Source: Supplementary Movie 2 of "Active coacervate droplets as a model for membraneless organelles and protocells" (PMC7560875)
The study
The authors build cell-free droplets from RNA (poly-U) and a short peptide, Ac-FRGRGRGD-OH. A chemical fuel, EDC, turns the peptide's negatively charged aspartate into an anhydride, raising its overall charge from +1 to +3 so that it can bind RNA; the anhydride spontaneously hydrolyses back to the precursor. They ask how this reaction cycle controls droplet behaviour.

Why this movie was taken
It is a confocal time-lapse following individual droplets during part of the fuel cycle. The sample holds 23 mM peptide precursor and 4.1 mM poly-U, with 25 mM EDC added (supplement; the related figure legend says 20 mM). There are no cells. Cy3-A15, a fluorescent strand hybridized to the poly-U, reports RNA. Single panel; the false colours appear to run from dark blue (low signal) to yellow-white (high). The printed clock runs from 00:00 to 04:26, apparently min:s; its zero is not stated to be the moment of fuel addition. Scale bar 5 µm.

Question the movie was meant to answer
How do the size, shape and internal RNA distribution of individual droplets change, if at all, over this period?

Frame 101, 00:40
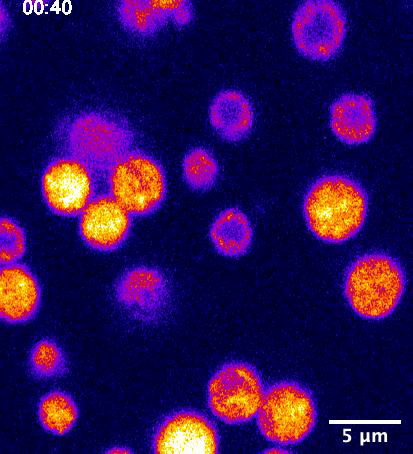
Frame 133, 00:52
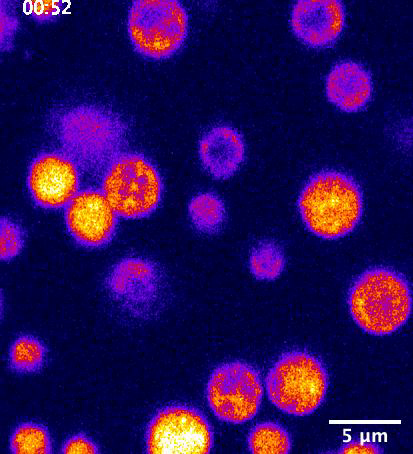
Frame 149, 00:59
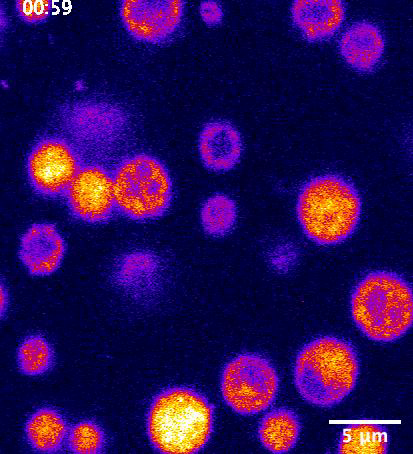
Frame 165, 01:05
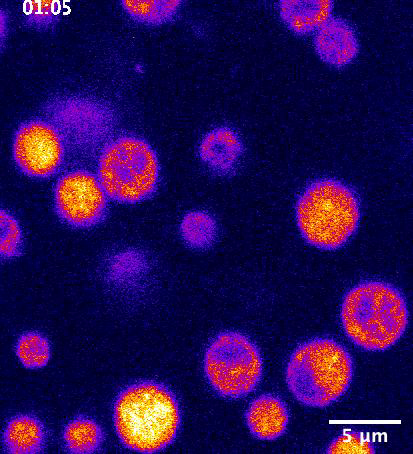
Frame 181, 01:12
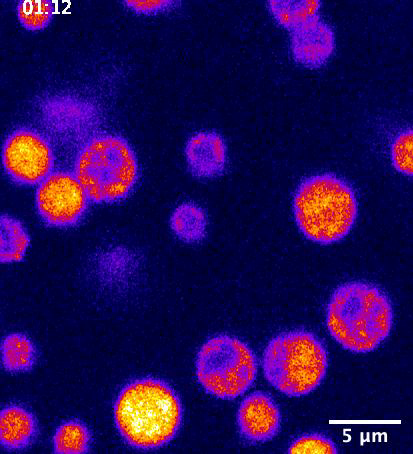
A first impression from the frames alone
Long, repeated contacts never lead to fusion, and contacting droplets do not visibly even out their RNA signal. Frames show the bright newcomer beside the lower-centre droplet in nearly every sampled frame from 03:10 to 03:40, and touching again at 03:56-04:03. It leaves still brighter than its partner, which keeps its outline. The left-edge pair stays together for about 20 s or more. The notes report early fusion in the study's full-cycle movie, so resistance to fusion may be acquired late. Inference: a charged or RNA-rich surface, or slow chain relaxation, blocks both merging and RNA exchange. Contact in one optical section does not prove surface-to-surface contact in 3D.

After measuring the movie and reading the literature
Late droplets stay side by side without merging
Late in the fuel cycle, three pairs of RNA-peptide droplets spent 17-30 s in total with no measurable gap and did not merge, but other apparent contacts were only close neighbours, the cause is untested, and the paper already says that fusion fades with time.

What could not be tested comes first. The movie is a single optical plane, so true contact in 3D, RNA exchange, surface charge and fusion probability per contact are all unmeasured. The cause stays open.

The droplets are RNA and peptide held together while a chemical fuel keeps the peptide charged. This movie is late in that cycle; its opening resembles Movie 1 at about 12:50, when droplets are hollowing out. The first reader noted long contacts without fusion or sharing of RNA signal.

I inverted the colour scale and tracked droplets. Of 23 neighbouring pairs, 7 spent at least 20 s with outlines within a quarter of a micron. Near is not touching: when both edges were fitted with the measured blur, only 3 of 7 fitted pairs spent 17-30 s in total below 0.2 um, and none of those 3 merged. The two bright cluster droplets sat about 0.6 um apart and came that close in 1 of 190 frames; the left-edge pair managed 8 s and visibly opens. Even the newcomer's 30 s is an upper figure, because it was defocused at first. Distances wander, so these are jostling neighbours. One other dim pair may have fused at frames 419-435, although its final size favours stacking. 'Never' is too strong.

Brightness is mixed. Three encounters show no convergence and three move together. For the newcomer pair, the few windows at close range even point towards evening out. Droplets also hollow, drift in focus and lose RNA, so absence of exchange is not shown.

A fusion marked early in Movie 1 finishes in about 2 s and Fig. 4b shows one in 4 s. By eye, filled droplets at 7-9 min already sit in unmerged chains, but no gaps were fitted there. The source says 'fusion became less apparent' with time and draws fusion as an early phase. Against a general rule, confined droplets of the same composition kept fusing until three were left at 12.6 min.

Crowding with slow film drainage is the simplest reading, at about even odds. Surface charge, viscosity, depth offset or the adenine probe remain possible. The core finding is already in the source; only contact times and gaps for seven pairs are added. Interest is low unless droplets are pressed together at defined times with two-colour RNA.

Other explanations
1. Surface charge or an RNA-rich skin blocks merging (about 20%). For: RNA-rich rims; zeta potential argued to stabilise condensates (PMC11053090). Against: nothing here measures charge; by eye, filled droplets at 7-9 min also sit unmerged.
2. Pairs at different depths, not touching (about 15%). For: newcomer defocused at frames 457-471; single plane. Against: both outlines sharp and abutting at frames 331-343 and 611.
3. High viscosity or slow chain relaxation (about 10%). Against: no clear half-fused dumbbells; poly-U phase of a related system is fluid and fuses fast (PMC9828839).
4. The adenine probe (about 5%). A30 and long terminal A runs lower fusion (PMC13031873); Cy3-A15 is present at 0.1-0.5 uM. Against: early droplets with the probe fuse.
5. Brightness differences reflect hollowing, focus or general RNA loss and say nothing about exchange: not separable here.

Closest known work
Nearest: PMC7560875 (source, opened): states that fusion fades with time in these droplets. What is left as new is only a measurement: contact times and gaps for 7 pairs in one movie.
PMC9400878 (opened at search terms): same peptide and poly-U, confined and z-stacked; all 39 droplets fused more than once, three left at 12.6 min. Speaks against a general early loss of fusion.
PMC13031873 (opened at search terms): related droplets; adenine-rich DNA lowers fusion, bead-like chains. Same outcome, added cause.
PMC9828839 (opened at search terms): related multiphase droplets; poly-U phase fuses fast.
PMC11053090 (opened at search terms): surface charge argued to resist coalescence in other condensates.
PMC11788481 (abstract only): simulated arrest of coalescence.

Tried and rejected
Outline distance alone as 'contact': rejected after the edge fit. Radius-jump scan: mostly track swaps, one unresolved case. Close-against-far brightness rates: 2-7 close windows per pair, mixed sign, one against the claim; track 92 may also swap with a second bright droplet near frame 485. Automatic alignment to Movie 1: correlations 0.28-0.47 with inconsistent offsets, so same-field identity is visual only. No repeated adjacent kept frames. Early fusion rate per contact in Movie 1: not quantified (small, fast, defocused, every 9th frame kept). Bleaching was not separated from RNA loss.

